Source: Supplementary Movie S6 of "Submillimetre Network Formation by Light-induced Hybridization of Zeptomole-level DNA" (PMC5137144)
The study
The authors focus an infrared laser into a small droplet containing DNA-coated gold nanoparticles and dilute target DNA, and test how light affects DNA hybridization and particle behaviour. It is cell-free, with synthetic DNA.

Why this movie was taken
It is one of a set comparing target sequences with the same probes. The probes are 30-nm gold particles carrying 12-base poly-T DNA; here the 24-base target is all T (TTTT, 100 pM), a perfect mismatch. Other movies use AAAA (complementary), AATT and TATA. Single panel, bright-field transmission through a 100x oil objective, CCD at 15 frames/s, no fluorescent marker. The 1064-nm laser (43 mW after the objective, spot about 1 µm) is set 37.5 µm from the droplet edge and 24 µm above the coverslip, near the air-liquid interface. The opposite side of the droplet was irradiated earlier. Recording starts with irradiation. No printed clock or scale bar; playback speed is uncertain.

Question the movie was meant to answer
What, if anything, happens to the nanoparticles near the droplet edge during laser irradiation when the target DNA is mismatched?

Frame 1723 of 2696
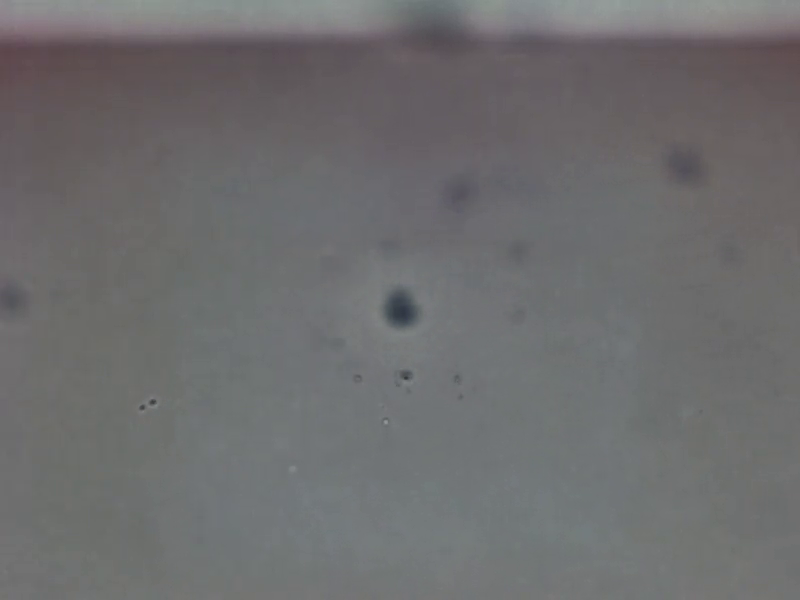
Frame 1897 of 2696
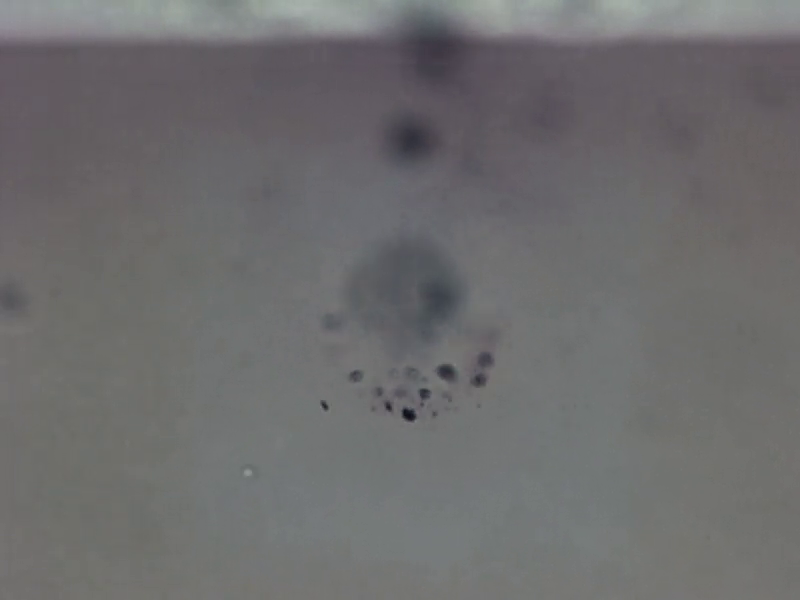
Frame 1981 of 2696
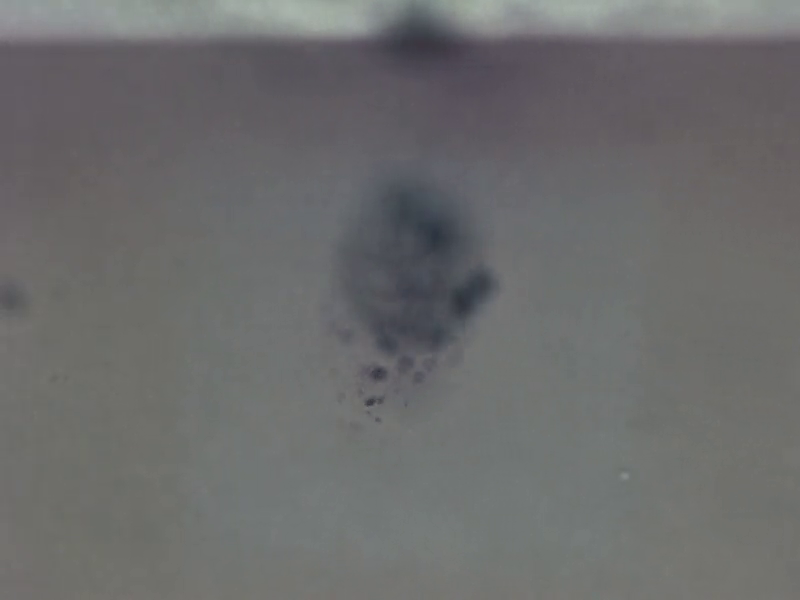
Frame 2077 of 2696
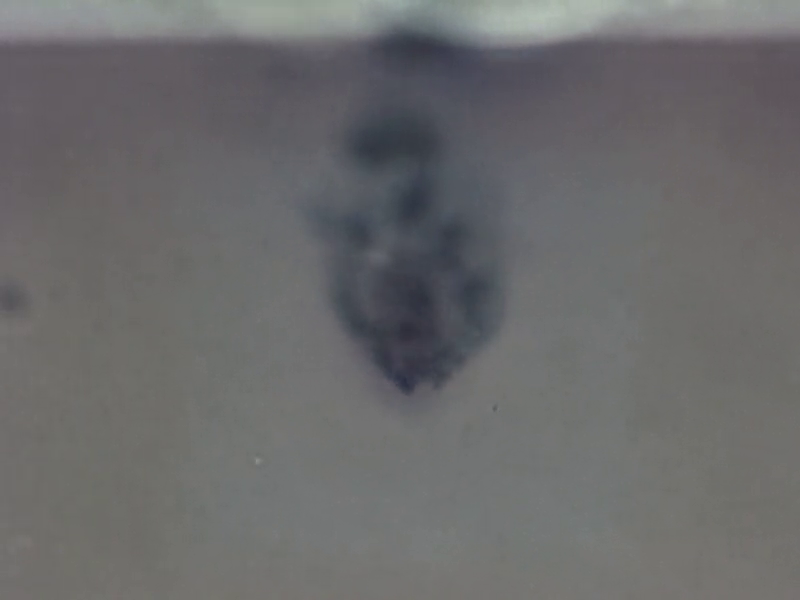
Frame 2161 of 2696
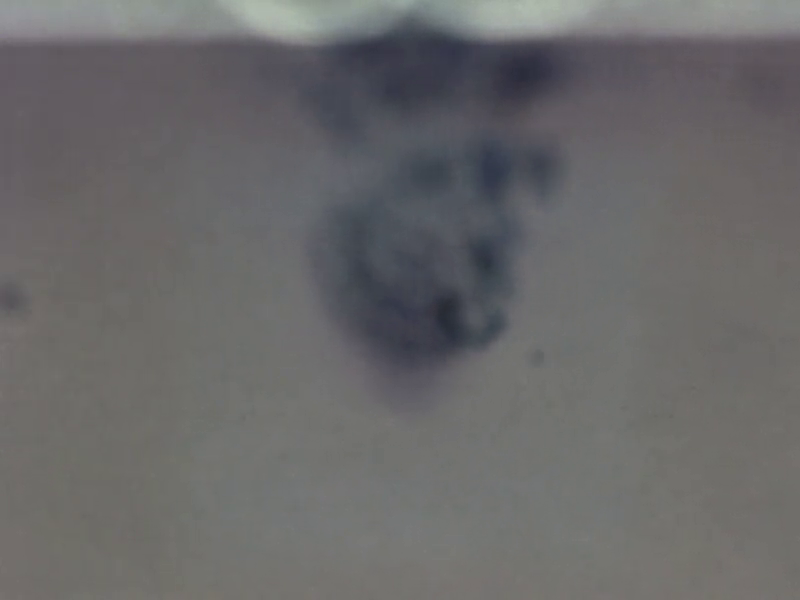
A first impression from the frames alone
Abrupt switch from sporadic bodies to a broad translucent disc, with simultaneous changes at the rim. Seen: one compact body at frame 1723 is replaced by frame 1771 with a clumpy ring around a paler centre, then by a smooth translucent grey disc (1848-1897). Bright lobes appear outside the rim, and the edge band loses its separated-gold tint. From my earlier notes, matched and partly matched targets in companion movies show a similar burst much sooner. Inference: this is a threshold rather than steady growth. Enough absorbing gold collects to start runaway heating, possibly with a microbubble. DNA matching would then set the time to reach the threshold rather than whether gathering occurs, so a readout at one fixed time would exaggerate specificity.

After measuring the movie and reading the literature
Mismatched droplet gathers gold late, after rim lobes appear
In the one mismatched-DNA droplet filmed, gold stays sparse for about 117 seconds, then bright lobes suddenly appear outside the droplet edge and gold builds up gradually at the laser focus; the three other droplets (one per DNA target) show the same set of events earlier and mostly less abruptly.

The tests that would settle the cause (replicates, power and gold series, temperature, surface height, a no-target droplet) do not exist here. What follows rests on four droplets, one per target.

In the mismatched droplet small bodies come and go at the focus for about 117 s. Between frames 1751 and 1756 a round disc forms, and lobes appear outside the rim. The rim change is real: 3.5 times larger than any of 350 earlier steps. The focal change is less of a switch than the reader saw. The area jump was matched or exceeded in 22 of 350 earlier steps, and gathered gold rises smoothly through the event and ramps until about frame 1896. Small bodies had been multiplying since 1726, and the edge tint had already halved.

All four droplets show focal darkening, rim lobes and edge-band loss. Lobes reach half level at frames 31 (AAAA), 111 (AATT), 1001 (TATA) and 1756 (TTTT). The rim rise is sharp in two of four. In three of four the lobes lead the focal gold by 40-55 frames, about 3 s; TATA is reversed. The lobes coarsen as merging condensate would. I infer heating, but it was not measured.

This fits the positive feedback the authors propose. It does not fit the reader's trigger: visible compact gold was lower before the switch than in earlier periods without one, levels at the switch differ between droplets, and the rim usually responds first. Unseen, out-of-focus gold could still matter. Body colour drifted toward red absorption, unevenly, and TATA does not match. A bubble is unsupported but not excluded at this sampling.

Whether matching sets the delay is undecided. The order agrees, and the no-laser controls show true specificity at high target. Against it, TATA began with a surface film, and the paper's averaged 10 nM data show AATT and TTTT nearly overlapping.

The paper already prints the mismatched disc at 120 s, while saying the network did not grow. Its 30-s comparison (Figs 3c, S1) falls after two droplets have changed and before the other two, so caution about that readout is fair for these four movies only. The group's later work found laser assembly with or without a match. What remains unreported, as far as I read, is the timing and the rim events; this is a modest addition to a known mechanism.

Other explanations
(a) Microbubble at the focus. For: round disc, sudden rim response. Against: no strong dark refracting rim; discs in S3-S5 remain about 420 frames after the inferred laser-off, like a deposit. A brief bubble between samples is not excluded. About 15% as a necessary step.
(b) Evaporation lowering the surface onto the fixed focus, so delay reflects geometry. For: focus near the surface, height unrecorded, side-band tint and background drift slowly throughout. Against: the pre-switch rim moves only about 2-4 px at the positions checked, but that does not measure height; after the switch the apparent rim shifts up to 13 px where lobes lie. About 25% as main cause of the delay; not excluded.
(c) DNA match sets the delay. For: order AAAA < AATT < TATA < TTTT. Against: n=1 each; TATA starts with a patchy surface film; the paper's three-measurement averages at 10 nM, at another focus height, put AATT and TTTT almost on top of each other. About 35%.
(d) Incoming branched aggregate as trigger: arrives about frame 2221, some 465 frames late; rejected.
(e) Focus change, splice or exposure jump: dirt spot stable, mean frame difference 1.7; about 2%.
(f) Ordinary fluctuation: the area jump alone would fit it (22 of 350), but the rim step and the 150-frame gain do not; about 2%.

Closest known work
Nearest: PMC5137144 (opened; source paper). Same images and same feedback mechanism; what is left is the timing across the four movies, the rim lobes preceding most focal gold in 3 of 4, and the consequence for a 30-s comparison.
PMC11877512 (opened by keyword passages; same group's later method): laser assembly occurred with matched, mismatched or no target, and fluorescence separated them. Same: gathering needs no match. Differs: mixed microparticle-gold probes in a microwell, end-point images, no switch timing.
PMC11240255 (opened by keyword passages): DNA-coated gold, clustering raises absorption and drives convection, with delay and feedback. Differs: bulk cuvette, 808 nm, oscillations.
No close match for lobes beside a laser-heated contact line in two searches, which is weak evidence of absence.

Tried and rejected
Sideways kick of a tracer pair at the switch: withdrawn after comparing with its earlier steps. Jump in focal area as proof of a switch: not exceptional by itself, 22 of 350. Shared visible-gold threshold: not found. Drift, splice, exposure: rejected. Incoming aggregate: too late. First colour-ratio measure was contaminated by fading red haze and repeated with local background; a check returned nothing. Onset rules disagree: brightness percentile gives 26/101/991/1756, the profile measure first crosses threshold at 26/61/936/1726, so AATT and TATA onsets are uncertain by about 40-55 frames. Largest-area onset for TATA is unreliable because of its surface film. Laser-off in S6 was not isolated because the aggregate moves then.

